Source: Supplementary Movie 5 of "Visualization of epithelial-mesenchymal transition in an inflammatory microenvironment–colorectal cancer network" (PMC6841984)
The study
The authors built a fluorescent reporter meant to follow epithelial-mesenchymal transition (EMT) in living human colorectal cancer cells, and used it to test cytokines, growth factors and macrophages.

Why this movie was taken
It is one of a set of time-lapses of two reporter lines, untreated or given a cytokine. Here RKO-VRV3 cells (human colorectal cancer RKO cells stably carrying the VRV3 vector) are treated with TNF-α (20 ng/ml in the paper's matching experiments). In VRV3 the promoter of the mesenchymal gene vimentin drives red fluorescent protein (RFP), and the vimentin 3′-UTR is included so that microRNAs can also regulate it. Red is RFP, reporting activity of this construct; grey is the transmitted-light view of the cells. Single panel, Olympus FV10i confocal microscope. The recording covers 48 h in 48 frames, so probably about 1 h per frame (interval not stated). No clock or scale bar is visible in the frames seen.

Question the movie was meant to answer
Do the reporter signal, the shape of the cells and their contacts with each other change during TNF-α treatment, and if so, how and when?

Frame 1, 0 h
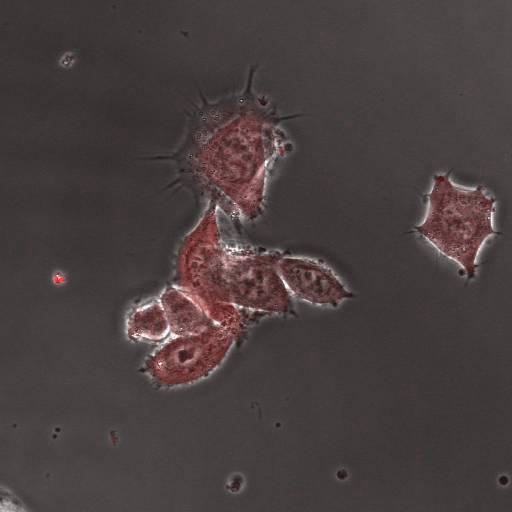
The human colorectal cancer cells here carry a reporter of vimentin control. The vimentin promoter drives RFP, and microRNAs can cut its output through the attached 3′-UTR, so the signal integrates transcription, mRNA stability and translation, and does not show vimentin filaments. In other work, TNF-α raised vimentin and the EMT factor Slug in RKO within 12 h (PMC6471988), and in HCT116 it stabilised Snail and gave spindle shapes after 4 days (PMC3576347); prolonged exposure can also stress or kill cells. The experiment asks whether this inflammatory signal raises reporter output as cells elongate and separate. Because RFP must be made and mature, its level should lag promoter activity by hours.

At the start, the reporter is already on in every attached cell, unevenly: the curved, elongated cell in the cluster and the oval cell below it are brightest. RKO has been reported with little E-cadherin but also little vimentin when untreated (PMC6471988), so TNF-α probably meets weakly joined cells with low vimentin output. About six cells are packed together with narrow bright borders, showing contact but not proving mature junctions. Above them, a compact triangular cell probably overlaps a second, widely spread cell, whose lamella bears long filopodia or retraction fibres. RFP falls from the triangle to about a quarter at its sharp edge, so the spread cell probably makes little RFP, though thin cytoplasm also lowers its signal. One separate cell is polygonal, its concave edges stretched between adhesive corners, suggesting contractile tension.

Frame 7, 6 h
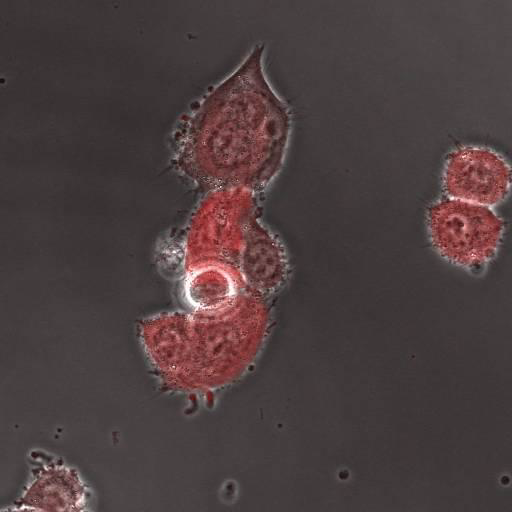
The cells keep dividing and draw closer together rather than scattering. The lone polygonal cell rounds up and divides within about an hour, so its concave edges at the start may have reflected pre-mitotic retraction as well as tension. Its two daughters then flatten but stay joined. In the cluster, the outer spindle-shaped cell shortens against its neighbours, and the group compacts into a column. The spread member of the overlapping upper pair replaces its fan of protrusions with one tapered tip, becoming more polarised while keeping contact below. Between 5 and 6 h a flat cluster cell rounds into a refractile sphere, probably entering mitosis, although detachment or death is possible.

Reporter output rises unevenly: the column cell, the lower cells and the two daughters are clearly brighter by 5–6 h, while the upper pair and the shortened cell stay dim. This timing suits new RFP synthesis after NF-κB signalling, and although thicker cells also look brighter, the daughters brighten while they spread. Untreated RKO reporter cells in the companion movie show no such general rise over the same hours, so the cytokine is a likely cause, with one field for each condition.

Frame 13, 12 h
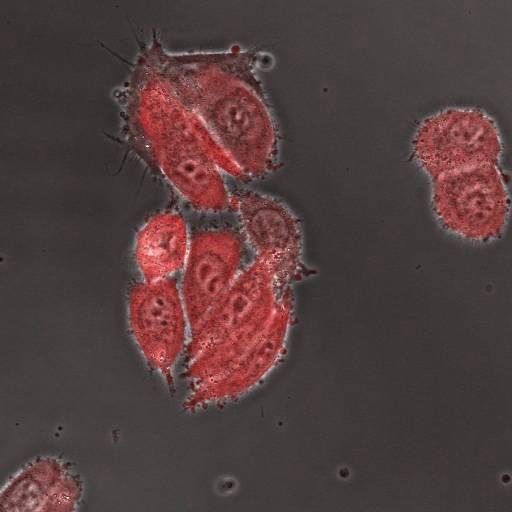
The compact column loosens into separate elongated cells, mostly between 9 and 11 h, while cell number rises. The sphere seen at 6 h is gone by 8 h, replaced by spread cells, ruling out death, though its division is not resolved. Two small, bright, rounded cells at 10 h are probably daughters of the column cell. In the same hour a lower left cell turns refractile and sheds RFP-containing strings, and an extra cell stands there afterwards, so it probably divides too. By 12 h one bright column daughter has respread as a long cell against the upper pair, leaving a gap behind it. The lower cells become tapered and lie side by side, with clefts opening between some of them. This is partial loosening with contacts exchanged, as actomyosin remodelling could produce. It resembles EMT, but post-mitotic respreading may contribute.

The spread upper cell's taper was transient: it has broadened again into a concave edge between filopodia-bearing corners, and its brighter companion now stands out as an oval cell beside it.

Reporter output rises in the lower cells, yet the small right-hand cluster cell stays dim. The lone sister pair stays joined and holds a nearly constant RFP level per area from 8 to 12 h while it spreads by about a quarter, so its earlier brightening was not simply thickness.

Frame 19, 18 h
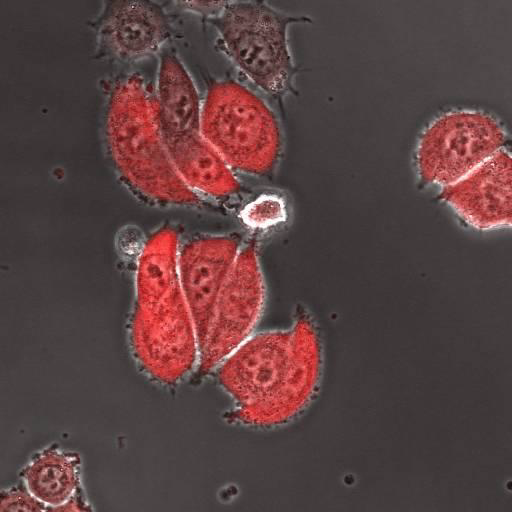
The cells rearrange by pulling apart into small groups. The dim spread upper cell, which had overlapped its neighbours, withdraws by 15 h, rounds up at 16 h and is replaced by 17 h by spiky cells, probably its daughters. Even as a thick sphere it holds only about a quarter of the RFP of the bright cell next to it, so it is truly low in output and not just thin. The daughters are just as dim, suggesting that low reporter output is inherited through this division. Its departure uncovers a dim spindle-shaped cell wedged between bright ones. In the lower cluster, a cleft opens at 15 h and a pair slides away, keeping only a narrow contact.

The small dim cluster cell rounds at 15 h, then shrinks into a jagged, refractile body for two hours. This looks more like death than mitosis; TNF-α toxicity is possible, but one cell cannot show it.

RFP rises further in most bright cells, most clearly the right-hand upper cell, and in the sister pair. Yet the brightest cells are mostly smooth and in contact, while the spikiest are dim, so reporter output and EMT-like shape do not track each other here.

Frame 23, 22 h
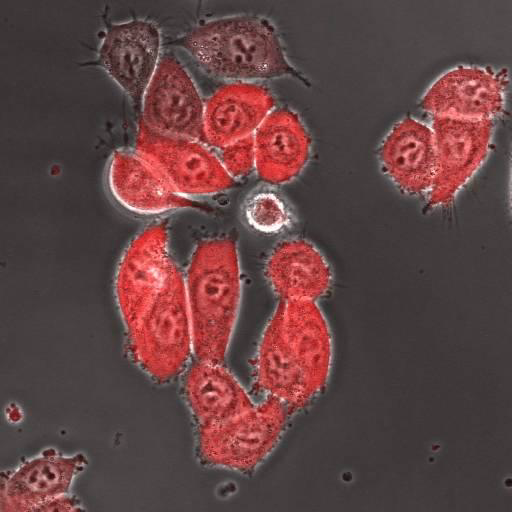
A wave of mitosis now drives most of the rearrangement. Both members of the lone sister pair divide between 18 and 19 h, suggesting that sisters keep similar cell-cycle timing. In the lower cluster, the tapered cell rounds at 19 h, and by 20 h two divisions appear to have turned three cells into five. The bright right-hand upper cell rounds at 20 h and has divided by 22 h; a small extra piece between its daughters may be a large bleb. Its left neighbour then rounds up, leaving a retraction tail. TNF-α has therefore not stopped proliferation.

As the lower daughters respread, a gap opens and the group becomes two arms, each still joined cell to cell, so division itself exchanges contacts without scattering.

Most daughters stay clearly RFP-positive and both spiky upper cells are still dim beside them. But the two probable spiky sisters, equal at 17 h, now diverge: the right-hand one almost doubles its RFP by 22 h while the left-hand one hardly changes. The dim wedged cell also broadens and brightens modestly. A low output can thus pass through division and still be changed afterwards, cell by cell. The shrunken cell never respreads, supporting death.

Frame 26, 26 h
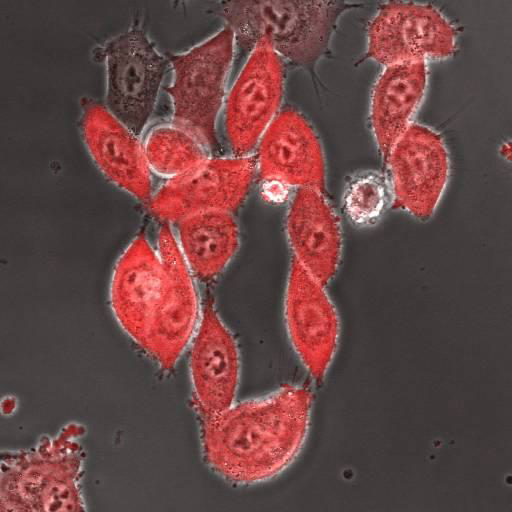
Division again remodels contacts, this time linking the groups into a ring around cell-free space. The central lower cell retracts to a refractile spindle at 23 h. By 25 h two small cells lie apart in its place, so it has probably divided, and by 26 h one has spread against the upper cluster while the other stays with the lower arm. The left-hand upper cell also appears to divide by 23 h, and its bright neighbour rounds up at 26 h, probably entering mitosis. The right arm stretches up to join the upper cluster by 25 h.

The wedged dim cell becomes concave and spiky, while a bright neighbour and several daughters taper into spindles. Elongation therefore occurs at both high and low reporter output, without a clear further RFP rise. The former sister-pair family loosens into a chain, parting at 25 h and touching again by 26 h.

The extra piece between the upper daughters shrinks, and a small refractile body lies nearby at 26 h; it was possibly a non-viable division product rather than a simple bleb.

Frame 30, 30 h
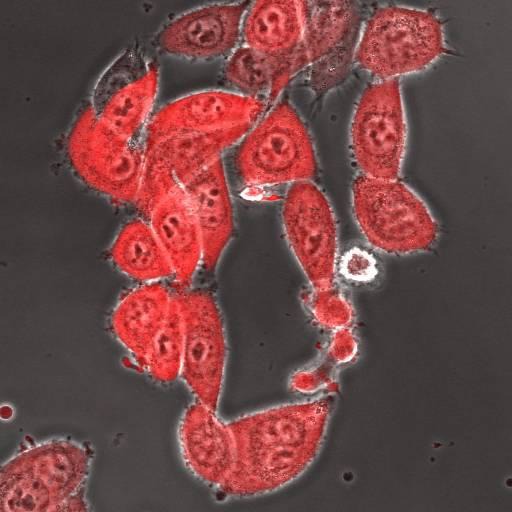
Division keeps reshuffling neighbours, and cells with low and high reporter output keep their difference. The bright upper cell that rounded up at 26 h has divided by 27 h, confirming mitosis. One bright daughter settles over the dim spiky cell, while the other flattens back into the cluster. The dim wedged cell gives two dim daughters in the same hour, strengthening the case that output is partly inherited.

In the lower left pair, rounding at 27 and 28 h is followed by what look like four daughters by 29 h. Two join the upper group and two stay below, so siblings exchange contacts as they respread.

A bright upper spindle cell moves onto its dim neighbours by 28 h, drawing out a trailing tail: motility resembling EMT, but in one cell. The former sister-pair chain broadens yet stays joined.

The right arm's lower cell, intact at 29 h, becomes RFP-containing lobes and beads by 30 h. The two largest lobes are smooth and rounded, and the bright upper cell passed through a similar blebbing mass when it divided at 21 h, so a violently blebbing division is more likely than apoptosis, which this frame alone cannot exclude. Across the field RFP per cell area rises only about a tenth in these four hours.

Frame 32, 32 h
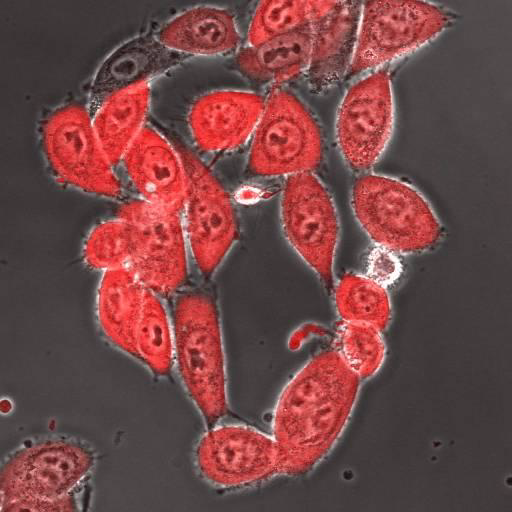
The cells exchange contacts over two hours by crawling past one another, without scattering. The beaded right-arm cell proves to have divided through violent blebbing: two RFP-positive cells stand in its place at 31 h and show nuclei by 32 h, with a border between them. A curved RFP-containing piece remains beside them, probably shed or trailing cytoplasm. The large bottom cell stretches up to meet these daughters by 31 h, nearly closing the ring.

In the left cluster, the bright arched cell tapers at 31 h, then pulls free and shortens against the triangular cell by 32 h. Its former neighbours slide over each other, and clefts open between them and beside the lower pair. Actomyosin contraction and weak adhesion would allow this.

The dimmest cell elongates between 31 and 32 h to bridge two groups, yet has lost about half of the RFP it had a few hours earlier. Reporter output shows no general rise, so this motility again does not track it.

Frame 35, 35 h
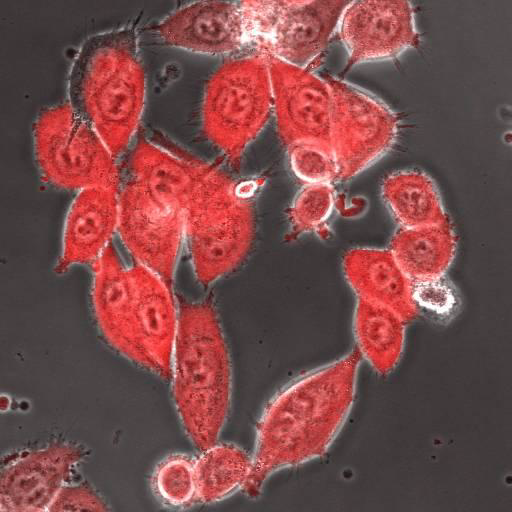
Three more mitoses break the ring open at the upper right while adding cells. The large right-arm cell lets go of its neighbours and rounds up at 34 h, and by 35 h its two daughters are stacked on the earlier sister pair. The inner spindle cell withdraws its tail from that pair at 34 h, and its daughters at 35 h are still rounded, blebbing and pressed against the upper cluster. A curved RFP-containing piece lies beside them; the similar piece from 32 h was gone by 33 h, so these are probably remnants of retraction tails. The small bottom cell rounds and divides over the same hours.

Meanwhile the right upper cell spreads against its neighbour, and the big bottom cell narrows to a spindle joined only by its tips. On the left, a bright cell overlaps the dimmest cell by 35 h, so brightness there is not a switch in its reporter. RFP shows no general rise, so loosening still follows division and crawling more clearly than vimentin-reporter output.

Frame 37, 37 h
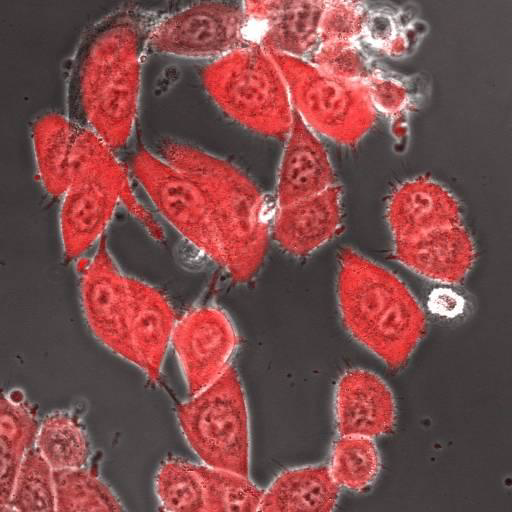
Division again drives most contact loss. Two upper right-hand neighbours, including the bright triangular cell, release their adhesions and round up together at 36 h; by 37 h several small, blebbing cells replace them, probably from two divisions. The large bottom spindle collapses into blebbing pieces at 36 h, but two cells are respreading there at 37 h, so this was division, not death. A third cell beside them could mean a tripolar division, or a neighbour crawling in.

The inner daughters flatten by 36 h, still joined, and dim as they thin. The right-arm pairs separate. In the older pair, which had shown a clear border through 35 h, the border is gone by 36 h and two nuclei share one smooth outline. The cleavage furrow probably regressed before the daughters were fully severed; fusion or complete overlap would look similar. In other cells, sisters have been filmed merging into one binucleate cell after hours in cytokinesis (PMC4891019).

In the left cluster, a bright cell lets go of its neighbours within an hour, moves down against the bottom spindle and becomes a smooth oval, leaving thin tails behind. This could be EMT-like crawling or retraction before mitosis. Most cells keep neighbours and RFP shows no general rise.

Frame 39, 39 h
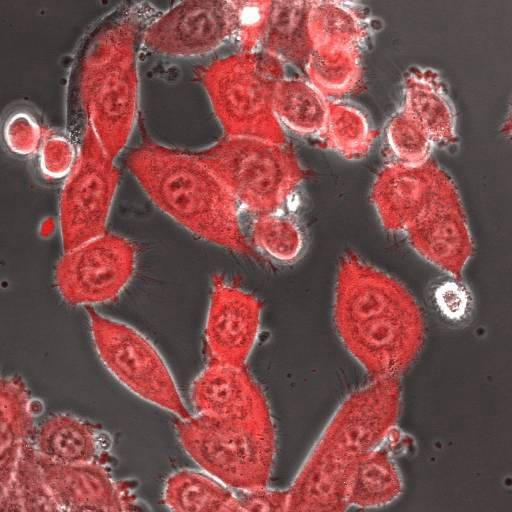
Division and short-range crawling keep exchanging contacts, with loss and gain side by side. In the left cluster, the oval cell that had moved against the bottom spindle breaks into a blebbing mass at 38 h, and by 39 h two cells occupy its place, one with a ruffled free end, so this was probably division. Its earlier move therefore looks more like pre-mitotic retraction than EMT-like crawling. The bright upper right-hand cell gives a rounded pair by 38 h, and a cell on the left edge gives two small spheres by 39 h. An earlier blebbing pair drifts out and settles on the right-arm pair.

The upper of two overlapping left cells slides off its partner and bristles with filopodia, leaving that partner as a spindle attached mainly by its tips. Meanwhile the lower right-arm cells stretch and rejoin the large cell above. That cell still holds two nuclei without a visible border, strengthening the case for failed cytokinesis. The inner daughters part, but their identities become uncertain. RFP shows no general rise, so contact turnover still does not track reporter output.

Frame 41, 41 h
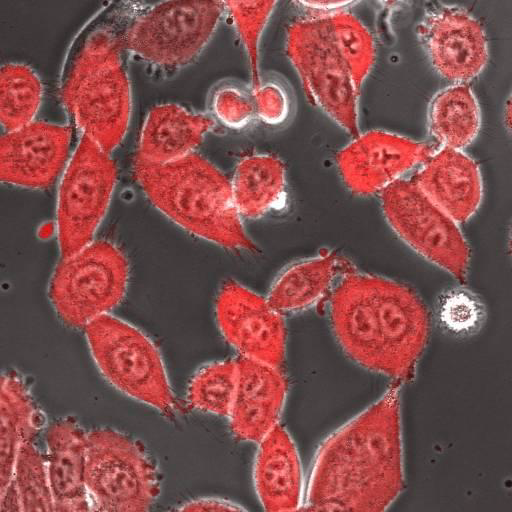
Four more mitoses, in progress or just finished, loosen the central group while crawling cells rebuild contacts elsewhere. The cell overlapping the triangular cell rounds up at 40 h; by 41 h two smaller cells flank the triangular one, probably its daughters. The bright cell above then lets go and is a refractile pair in cytokinesis by 41 h, so rounding and division took about an hour. In the lower chain, a sphere at 40 h becomes two cells with a clear border at 41 h. The left-edge spheres flatten into joined daughters and one docks on the left column.

The small central cell crawls free at 40 h, then elongates to bridge the lower chain and the binucleate cell, whose two nuclei share one rounded outline, still fitting failed cytokinesis. On the right, a bright cell respreads against the pair by 40 h, but a cleft opens by 41 h; a dim cell tapers onto its other side. RFP shows no general rise, and bright and dim neighbours keep their difference.

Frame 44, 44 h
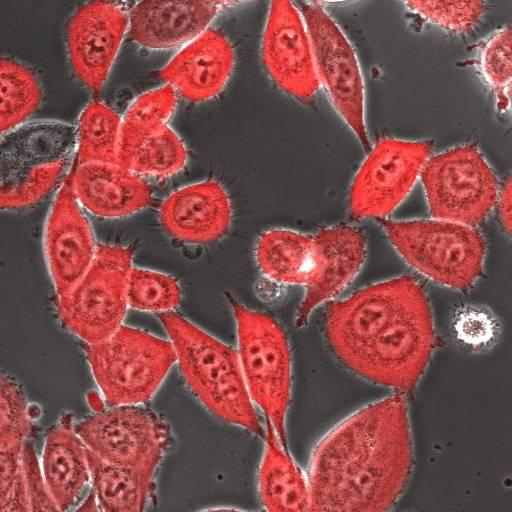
The network loosens and rejoins as daughters respread and cells crawl short distances. The dividing pair at 41 h separates by 42 h; one daughter docks on the dimmer cell below and the other flattens higher up. The large triangular cell then releases its upper neighbour, retracts to a tail, and by 43 h is replaced by blebbing cells shedding RFP-containing pieces. By 44 h a filopodia-fringed cell and an oval cell on the left column are probably its daughters, so this was another violent but viable division.

Its small companion crawls off and meets the central bridging cell, which has left both the chain and the binucleate cell. In the lower chain, one sister contracts, detaches and docks on the left column, while the other narrows into a spindle.

The dimmest cell, which had lain as a dark sheet with its own nucleus along a bright column cell, lets go by 42 h: sheet and nucleus vanish from there and a compact, nearly RFP-negative cell appears at the column's left side, spreading by 44 h. It is alive, but its output, already the lowest, has fallen from weak to almost undetectable. RFP elsewhere shows no consistent rise, and spindles form in both bright and dim cells.

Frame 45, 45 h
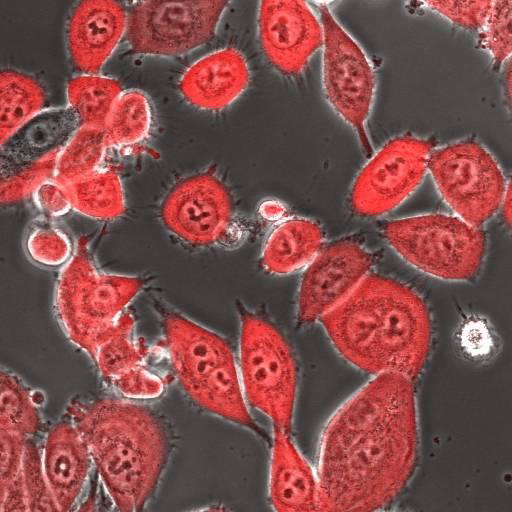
Mitotic rounding and contraction take the left column apart, while crawling cells make firmer contacts in the centre. The column's spindle cell gives way to two refractile spheres of unequal size, probably daughters, though the smaller could be a bleb. The polygonal cell below collapses into RFP-containing lobes and blebs, probably another violent division, but death is not excluded until these respread. Between them, the filopodia-fringed cell tapers into points, its small oval neighbour no longer distinct. Higher up, the overlapping pair shifts and one member rounds, leaving RFP-containing fragments that look like torn retraction fibres. The bright cell above lets go and sits alone.

In the centre, the dimmer cell slides off its partner, keeping a narrow contact, and docks broadly on the binucleate cell, which again shares one outline.

The nearly RFP-negative cell elongates into a spindle without gaining detectable reporter, strong evidence that shape change here does not require high output.

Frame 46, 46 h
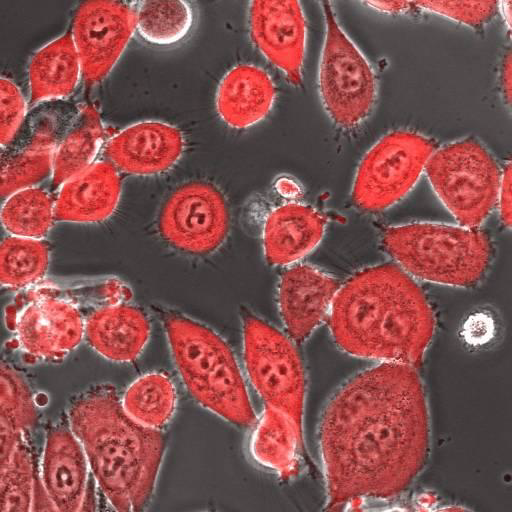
The left column rebuilds contacts as daughters respread, while new rounding and contraction break others. The two spheres of unequal size flatten into similar-sized touching cells, confirming division rather than a bleb. The polygonal cell's lobes have become two compact, smooth-edged cells, so its collapse was probably another violent but viable division. The tapered cell beside it is now a blebbing mass ringed by RFP-containing fragments, probably torn retraction fibres; it may be dividing too, but death is not excluded. Higher up, the rounded member of the overlapping pair spreads into a filopodia-fringed oval attached at one end.

The large dim upper cell rounds into a refractile sphere, probably entering mitosis. It stays dim although thicker, so its low reporter output is not simply thinness. The nearly RFP-negative cell shortens under a neighbour, whose overlap probably explains the signal now over it.

In the centre, the dimmer cell's broad dock on the binucleate cell shrinks to a narrow contact, so it was not a stable junction. The bottom spindle retracts and rounds. RFP shows no general rise.

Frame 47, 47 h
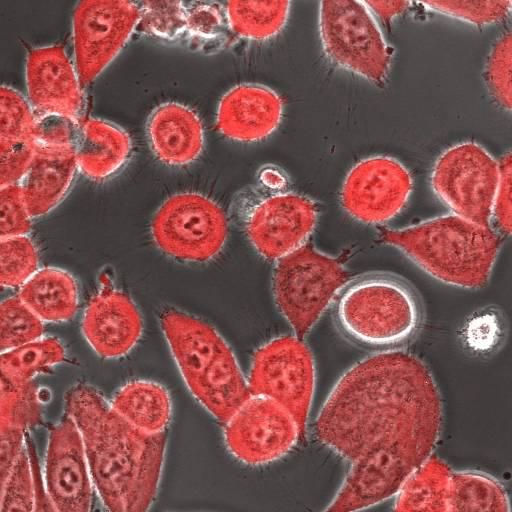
The cells end the recording still dividing and trading contacts. The binucleate cell releases most of its attachments and rounds into a single refractile sphere, probably entering mitosis. Because both nuclei go into one rounded body, they shared one cytoplasm, which supports the earlier failed cytokinesis; the sphere's area is about 1.7 times that of two mitotic cells at 34 h, as a cell of doubled content would give.

In the left column, two smooth cells now occupy the blebbing mass's place, so it was probably dividing, not dying. The rounded bottom spindle respreads as one cell between its two neighbours, so its rounding was probably a transient contraction. The dim upper sphere becomes a dim, two-lobed blebbing mass; violent division is likely, but the movie leaves death open. The nearly RFP-negative cell shrinks further among its bright neighbours.

The filopodia-fringed oval cell lets go of the left column and sits alone, and a bright right-hand cell detaches and becomes round. These bright cells separate without elongating, while the dim central cell stays spiky. RFP shows no general rise, so late contact loss does not track reporter output. In the untreated companion movie, cells at this time are mostly dim, long and packed together, so the single rounded cells here are at least not the usual end state of that field.

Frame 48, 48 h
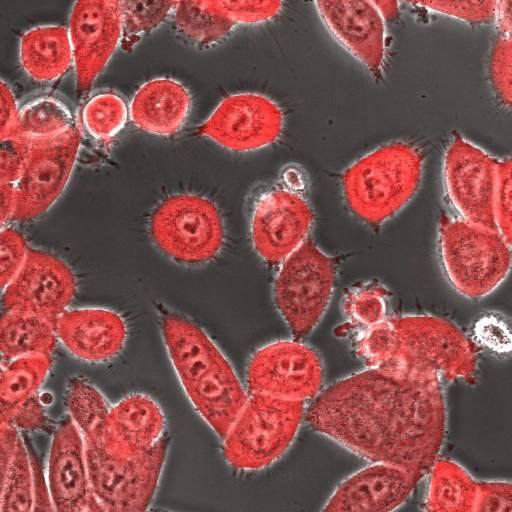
The last uncertain divisions mostly resolve, and the cells are still swapping contacts when the recording ends. The dim blebbing mass at the top is replaced by two flatter, dim cells, so it was probably a violent division that passed on low reporter output. The binucleate cell's sphere gives way to two small blebbing bodies and a larger, ruffled cell overlapping the big lower cell. These unequal products fit a multipolar mitosis, which other binucleate cells can undergo after cytokinesis regression (PMC4891019), but the small bodies could be large blebs.

In the upper left, a bright cell peels off the column into a small refractile sphere, leaving retraction fibres; mitosis or simple contraction is possible. Beside it a cell with little RFP over its upper part also rounds up, perhaps the nearly RFP-negative one. A lone oval cell docks lower on that column, while the big cell reaches the central trio.

The rounded right-hand cell draws out adhesive corners again without brightening. RFP ends without a general late rise, so EMT-like shape and reporter output remain poorly coupled. Untreated cells point the same way, ending longer and more spindle-shaped than these while staying dim; the earlier RFP rise, not elongation, is what sets the TNF-α field apart.

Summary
The RKO cells divide, crawl and repeatedly exchange contacts under TNF-α, while a vimentin promoter and 3′-UTR control how much RFP each makes. All attached cells already express some reporter at 0 h. RFP rises unevenly from about 5–6 h: averaged over RFP-positive cell area it is about 1.4 times the starting value at 6 h, 1.8 times at 12 h and 2.3 times at 22 h. It climbs slowly to about 2.6 times at 30 h and then holds level to 48 h. A few spiky upper cells stay far dimmer. Because division dilutes RFP, a steady level in dividing cells implies continued synthesis.

The cells compact by 6 h, then loosen and elongate between 9 and 12 h. From about 18 h, repeated divisions drive much of the rearrangement: cells release neighbours, round up and respread against new ones. They form an open ring by 26–35 h, then small groups, chains and some single cells by 44–48 h. Actomyosin contractility and weak adhesion probably allow this turnover. TNF-α does not stop proliferation, and several apparent deaths proved to be, or probably were, violently blebbing divisions; one shrunken cell, refractile from 16 h to the end, probably died.

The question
The movie answers this partly. Reporter output changes: most cells brighten between about 5 and 30 h and then hold that level. The paper's untreated RKO movie shows no such rise: apart from one bright cell its cells start about as dim as these and get slightly dimmer. The IL-1β movie shows a rise much like this one. The RFP increase is therefore probably a response to the cytokine, shared by two inflammatory signals, though each condition is one field and starting cells differ.

Shape and contacts change too, but reversibly and cell by cell. Spindles, compact cells and joined groups coexist at 44 and 48 h, and mitotic rounding explains much of the contact loss. Elongation cannot be credited to TNF-α, because untreated cells also elongate and end as longer spindles in a more continuous sheet while staying dim. The separate, rounded cells at the end here differ from that field, but density and division could explain this. Reporter output and EMT-like shape are thus poorly coupled, and the movie shows no uniform, lasting EMT. This differs from other work, where TNF-α made RKO cells spindle-shaped with more vimentin within 12 h (PMC6471988).

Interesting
Low reporter output partly persists through division: the dim upper cell at 16 h gave two dim daughters, and the dim wedged cell gave two more at 27 h. But the first two diverged. One nearly doubled its RFP by 22 h, while the other faded and, followed under a bright neighbour, probably became the nearly RFP-negative cell that emerges at 42 h. TNF-α evidently does not raise every cell. Heritable chromatin state, microRNA levels or reporter silencing could explain this. Confidence is moderate; lineage tracking, sorting dim cells and measuring endogenous vimentin and reporter copy number would test it.

One right-arm cell probably failed cytokinesis late. Its daughters formed by a blebbing division at 30–31 h, showed a clear border through 35 h, then shared one outline with two nuclei from 36 h. They rounded into a single large sphere at 47 h, and unequal products appeared at 48 h. Furrow regression fits best, though cell fusion is possible. Confidence is high for binucleation and low for multipolarity; labelled chromatin, membrane and centrosomes would test both.

Several cells divided with violent blebbing and shed RFP-containing pieces, at 30, 36 and 43 h for example. Excess cortical contractility or torn retraction fibres could explain this. Some blebbing around divisions is also seen in the untreated movie, so it is not specific to TNF-α; whether TNF-α makes it worse would need counts over many fields, with mild ROCK inhibition and caspase reporters to find the cause.

